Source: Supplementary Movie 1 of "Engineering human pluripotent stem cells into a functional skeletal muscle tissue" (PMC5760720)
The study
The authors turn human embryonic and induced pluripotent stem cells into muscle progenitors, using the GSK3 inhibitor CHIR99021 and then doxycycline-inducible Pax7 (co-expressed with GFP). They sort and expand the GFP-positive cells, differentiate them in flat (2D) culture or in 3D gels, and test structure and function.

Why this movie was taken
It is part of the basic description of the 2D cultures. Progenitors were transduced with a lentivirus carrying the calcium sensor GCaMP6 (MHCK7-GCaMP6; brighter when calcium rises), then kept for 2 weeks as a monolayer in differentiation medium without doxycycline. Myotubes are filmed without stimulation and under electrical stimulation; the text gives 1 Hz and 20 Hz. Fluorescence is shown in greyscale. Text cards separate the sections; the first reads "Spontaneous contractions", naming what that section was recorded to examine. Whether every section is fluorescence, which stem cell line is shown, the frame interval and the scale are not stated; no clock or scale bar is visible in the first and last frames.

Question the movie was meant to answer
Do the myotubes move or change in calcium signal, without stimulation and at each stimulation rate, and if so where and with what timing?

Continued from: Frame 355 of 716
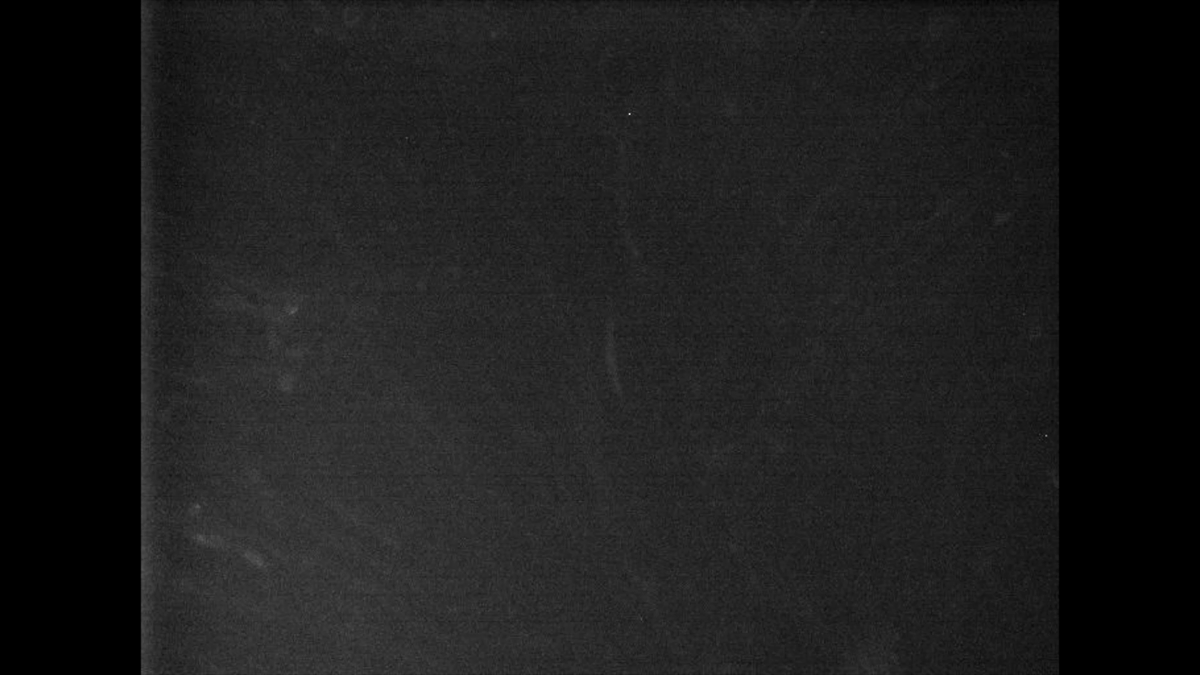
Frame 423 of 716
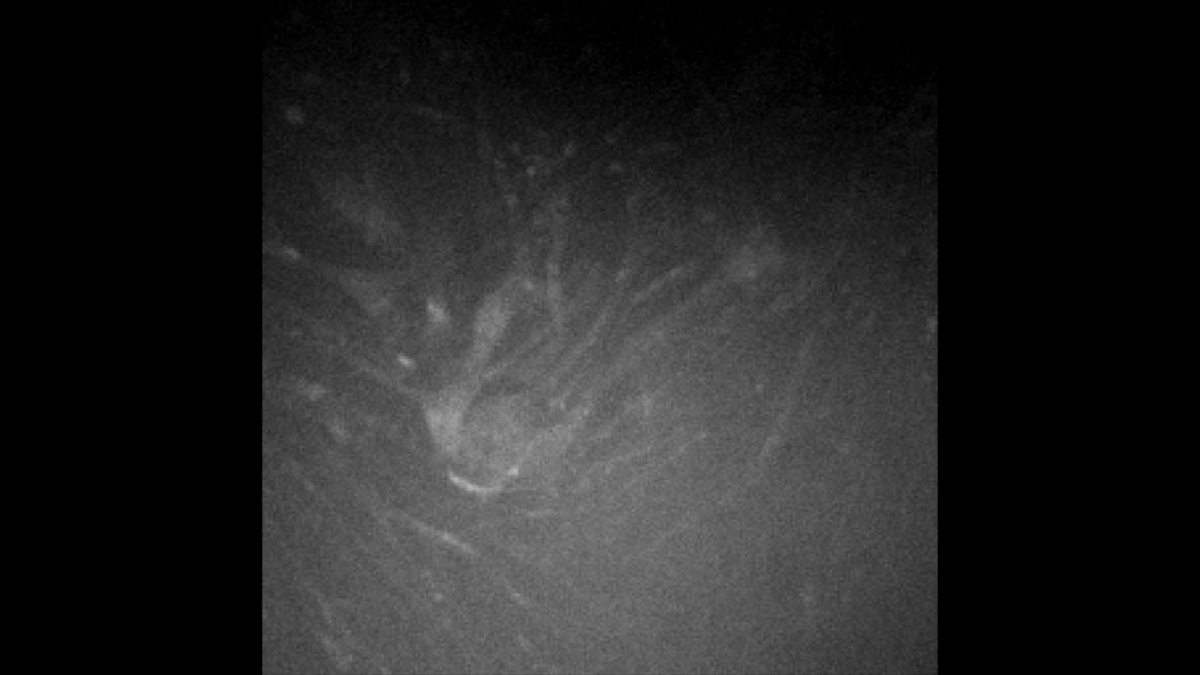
The myotubes now face an imposed trigger, and they answer it together. The card "Electrically induced (1Hz) Ca²⁺ transients" closes the unstimulated section, and a different field of GCaMP6-expressing cells follows, dim and steady through about frame 421. By 423 slender, probably myotube-like cells fanning out from a rounded mound, a broad, branched cell beside it and a curved cell along its edge have all brightened at once.

The mound may be a cell cluster or a place where contracting cells have bunched the sheet. A field pulse should depolarise many cells at the same moment, opening sodium channels and then driving Cav1.1 to release calcium through ryanodine receptors. Most of the rise falls within a single view step and no front crosses the field, as that mechanism predicts, although no pulse marker is shown.

The higher overall glow than in the last section is not evidence of more calcium, because field and illumination differ. One shared rise cannot show whether the cells follow each pulse; for that, separate responses must be seen one after another.

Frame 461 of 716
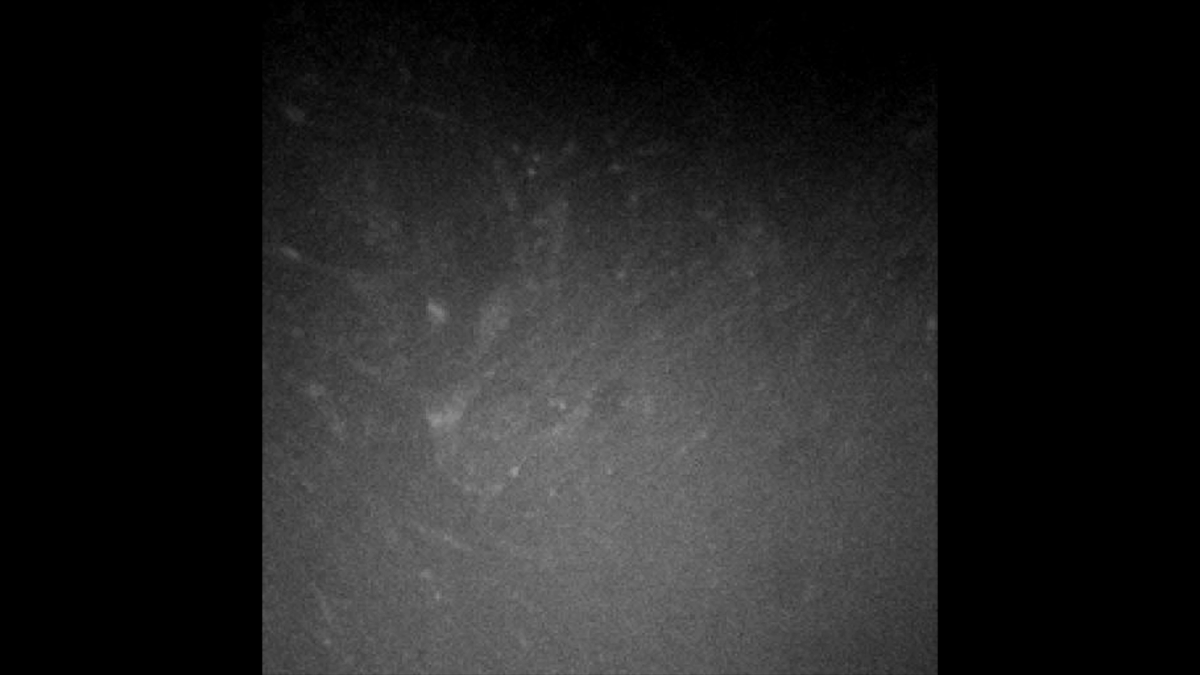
The stimulated myotubes release calcium together and then clear it together, as expected if a field pulse depolarises many excitable cells at once. The branched cell, the mound, its curved edge cell and the fanned slender cells, with thin cells well beyond the mound, brighten further to a peak near 427 to 429. They then fade in parallel, losing half their rise by about 440, and only a small remnant is left by 455.

The view then jumps to full rest at 457, and frames 457 to 461 repeat 417 to 421, noise included. The clip has started again from before the pulse, so the last part of the recovery is cut out rather than seen.

Several small fixed spots and the surrounding glow hardly change, which argues against a lamp change. The shared timing contrasts with the scattered unstimulated firing and favours capture by the stimulus over spread from cell to cell.

The fall probably reflects SERCA reuptake and GCaMP6, whose signal itself decays at only about 1 to 5 per second at room temperature [PMC5138832]. Little displacement is evident, so shortening is unproven. One response cannot establish 1 Hz following.

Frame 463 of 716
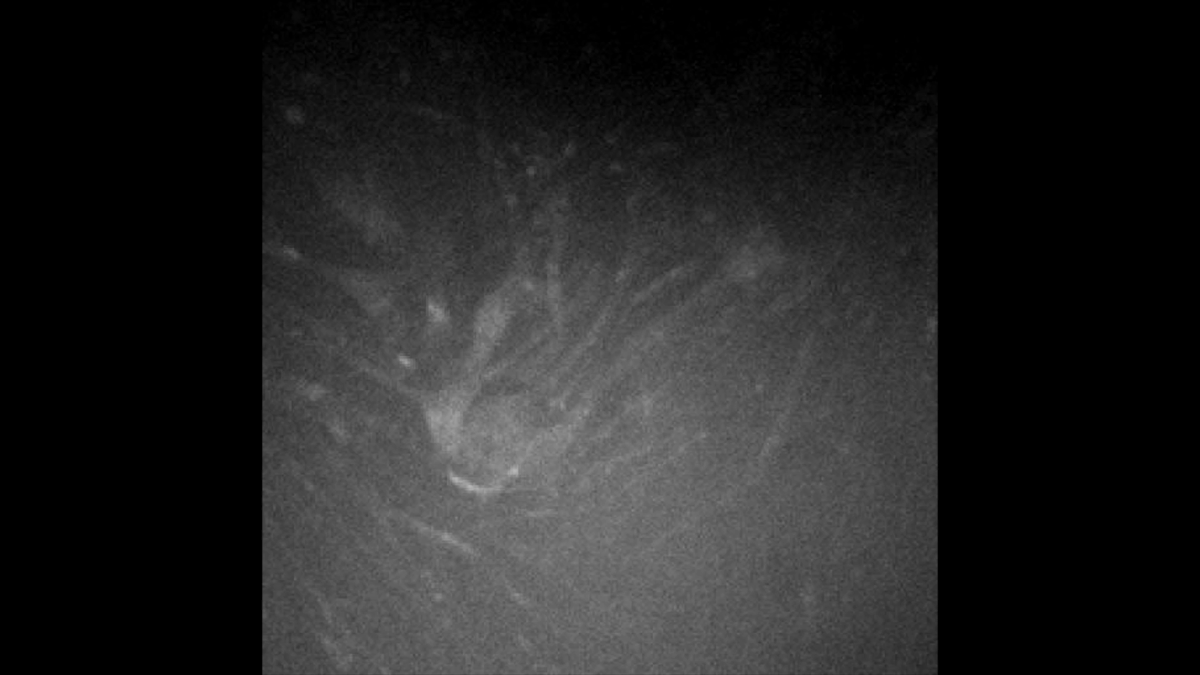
The myotubes appear to release calcium together a second time, but this is the same response shown again. Each frame from 457 onward repeats the one 40 frames before it, down to the camera noise, so the rise between 461 and 463 is the rise between 421 and 423. It adds no second pulse, and it cannot show that the cells recovered, refilled their stores or stayed excitable.

The replay does give another look at how the response starts. The branched cell, the mound, its curved edge cell, the fanned slender cells and thin cells below and to the right of the mound all rise from rest in one view step, far faster than the fall that follows. That fits ryanodine receptors opening in a burst while SERCA and GCaMP6 reset slowly, and the absence of a front crossing any cell or the sheet favours direct depolarisation by the field over spread between neighbours.

Landmarks such as the spot on the mound's edge barely move, so shortening remains unproven.

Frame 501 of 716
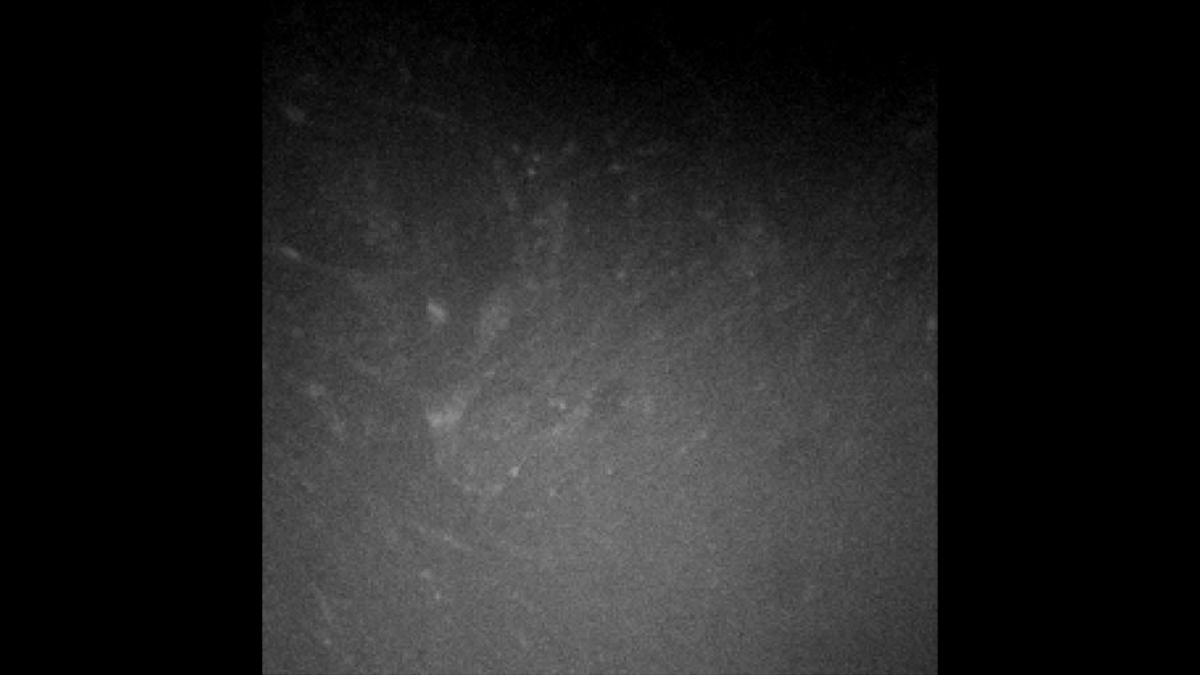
No new calcium event occurs here: the stimulated myotubes run through the recorded response again, and from 497 the clip returns to its start for a third pass. The low signal at 501 is therefore the pre-pulse view once more, not a second recovery, and it says nothing about calcium build-up between responses or about their interval. The 40-frame spacing is the length of the repeated clip.

The repeat does let the decay be compared between cells. The mound and the fork of the branched cell lose their added signal soonest, while the curved edge cell and the thin cell below the mound hold theirs longest. The fork looks brightest late in the fall only because it already glows most at rest, which points to thickness or more sensor rather than slow SERCA uptake. The slower cells could have weaker reuptake or a larger initial release.

A small bright body beside the branched cell fades with the others and so probably belongs to a responding myotube. Fixed landmarks show no clear shortening.

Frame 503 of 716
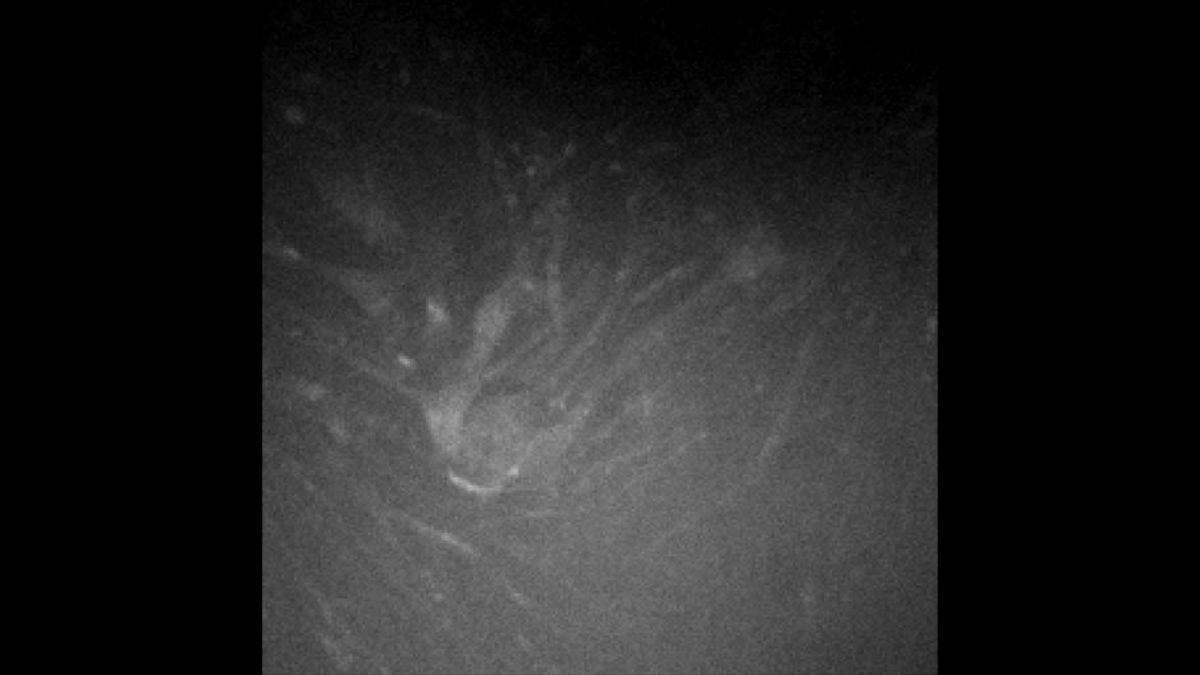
The myotubes seem to fire a third time, but the rise between 501 and 503 is again the recorded rise between 421 and 423, shown once more. The branched cell, the mound, its curved edge cell, the fanned slender cells and thin cells well to the right of the mound brighten in the same pattern and with the same noise.

No regularity follows from this. One response cannot show one-to-one pacing, refilling of the stores or recovery of excitability between pulses, and the even 40-frame spacing was set by editing. If the clip was cut to one pulse period, 40 frames would be about a second, but nothing on screen confirms that.

What stands is the single event: a rapid, shared rise that needs no spread from cell to cell, as expected when a field pulse depolarises excitable membranes together.

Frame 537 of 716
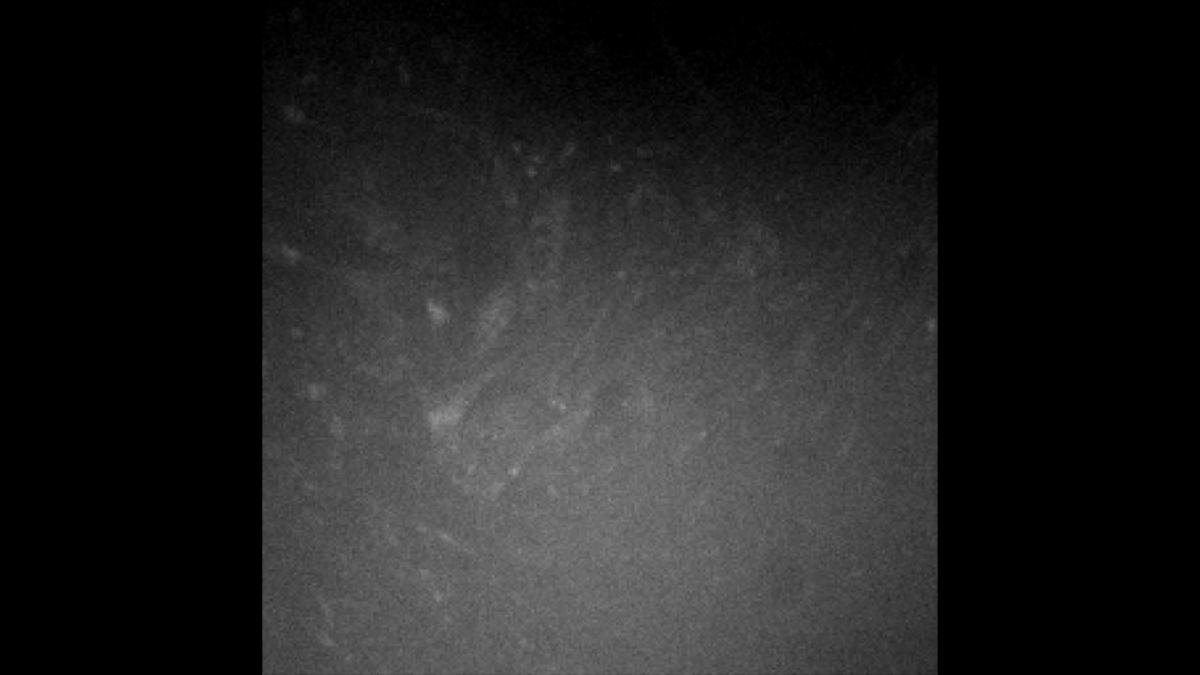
The recorded 1 Hz response runs for a third time, so the section holds one shared calcium transient and not three. The branched cell, mound, curved edge cell and fanned slender cells brighten to the same peak and fade as before; their equal brightness on each pass reflects the repeat and cannot test store depletion or failed excitation.

The final view, 537, is not a copy. There the cells are close to rest, which suggests that the transient clears almost fully about 115 frames into playback, or roughly 35 frames after its onset within the clip, although this view may not directly follow 535. No second rise is seen within that time, so any next pulse comes later.

If the 40-frame clip spans one pulse period at 1 Hz, the signal falls by half in about 0.3 s, which is slow for mature muscle but within reach of GCaMP6's own slow release of calcium. At 20 Hz, pulses would then arrive about every two frames, far too soon for this signal to reset. The spot on the mound's edge still shows no shortening.

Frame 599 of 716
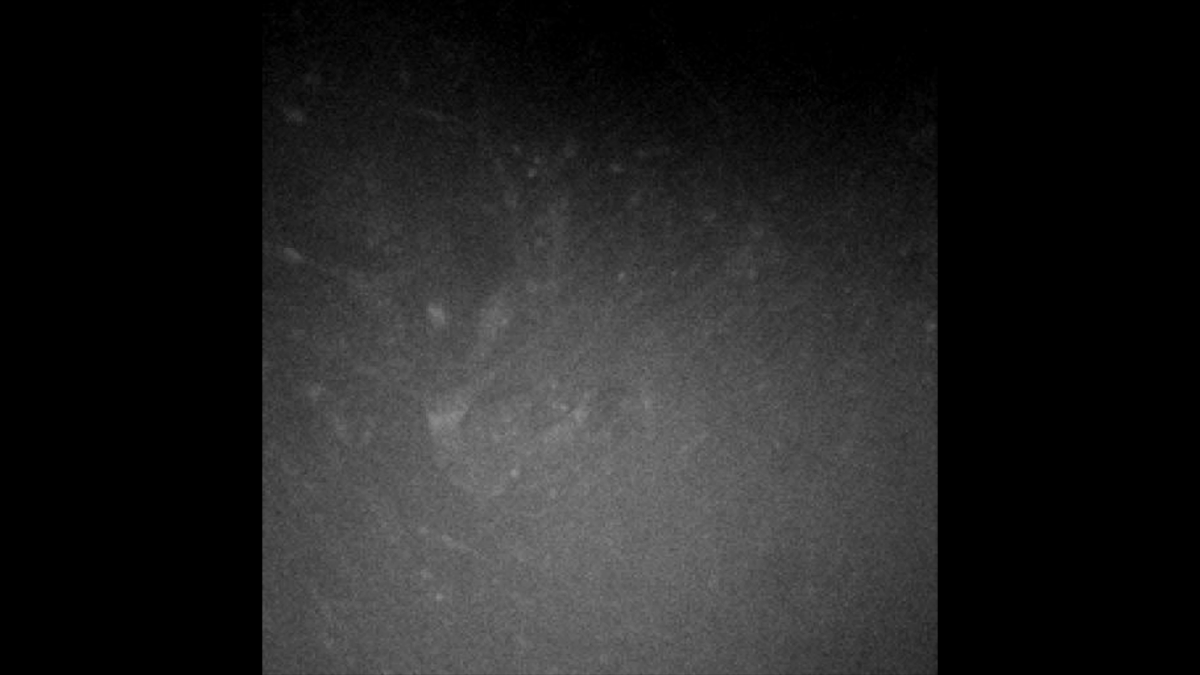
The myotubes are at or near resting calcium, probably before the faster train takes hold. The card "Electrically induced (20Hz) Ca²⁺ transient" ends the 1 Hz section, and the same field returns: the branched cell, mound, curved edge cell and oval body are all recognisable, so the two rates can be compared in the same cells.

Most slender cells are as faint as at 537 or fainter, so both responses can be judged from a similar resting level. The two sections are separate cuts, so this does not show what the 1 Hz pulses left behind. The fork still glows weakly, which favours thickness or more sensor there over unusually slow SERCA uptake, unless this view catches a late decay.

If the membranes can follow pulses arriving about every 50 ms, release should outpace reuptake and GCaMP6 should rise to a sustained, higher plateau. Failure to follow would instead give one brief rise or irregular flashes. The singular "transient" hints at one fused response but is not evidence. With only one view of the cells here, no response to 20 Hz can yet be claimed.

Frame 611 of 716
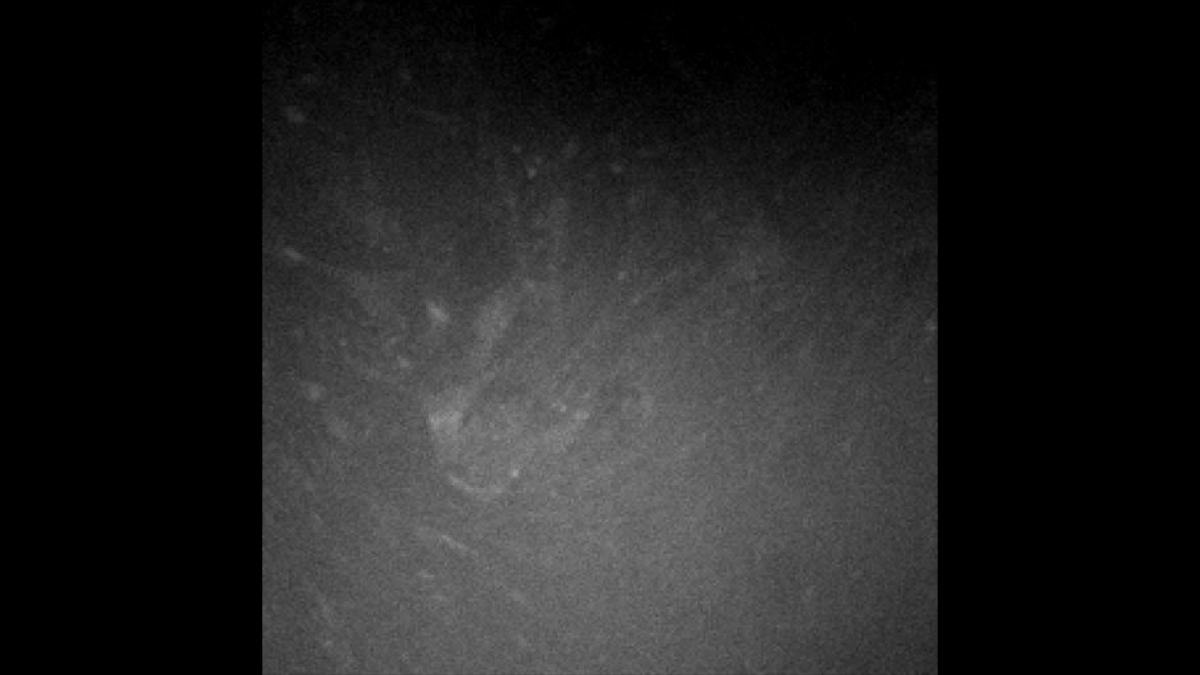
The stimulated myotubes stay at resting calcium for most of this interval, then begin releasing calcium together at its very end, probably as the first 20 Hz pulses arrive. Through about frame 609 they show no clear change beyond noise. By 611 the branched cell, the mound and its curved edge cell brighten modestly, as do slender cells to the left of the branched cell and below the mound. The oval body does not brighten, so a lamp change is unlikely, and the shared onset again fits direct depolarisation by the field.

The fork's steady glow during the quiet stretch rules against a late decay and favours thickness or more sensor there, as suggested earlier.

So far the rise is no larger than the start of the 1 Hz transient. One pulse or several could have caused it, so summation is untested; a climb past the 1 Hz peak, held without dips, would show it. The spot on the mound's edge has not moved, so shortening is not evident.

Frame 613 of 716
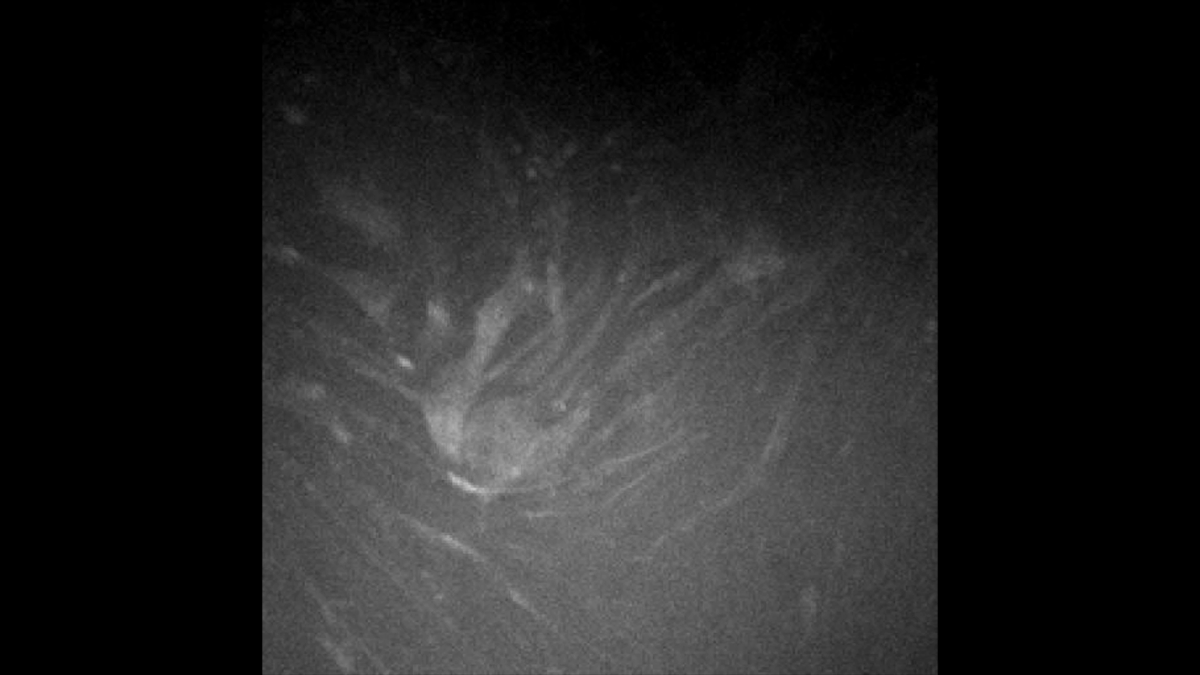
The stimulated myotubes now flood with calcium together, so the weak rise at 611 was the start of a shared response. The signal climbs in the branched cell, the mound, the fanned slender cells and, most strongly, the curved edge cell and the small body beside the branched cell. Thin cells below the mound and a long, curved cell far to its right also emerge by 613. No front crosses them, which again fits field depolarisation opening ryanodine receptors in many cells at once. The oval body brightens a little too, whereas the empty background barely changes, so a lamp change remains unlikely.

By 613 the shared signal is about as high as at the 1 Hz peak. If the 40-frame 1 Hz clip spans a second, only one or two 20 Hz pulses would fit in this step, and the 1 Hz response rose about this fast, so summation remains untested; the next few frames should show whether calcium holds or decays. The spot on the mound's edge stays put, so shortening is still not evident.

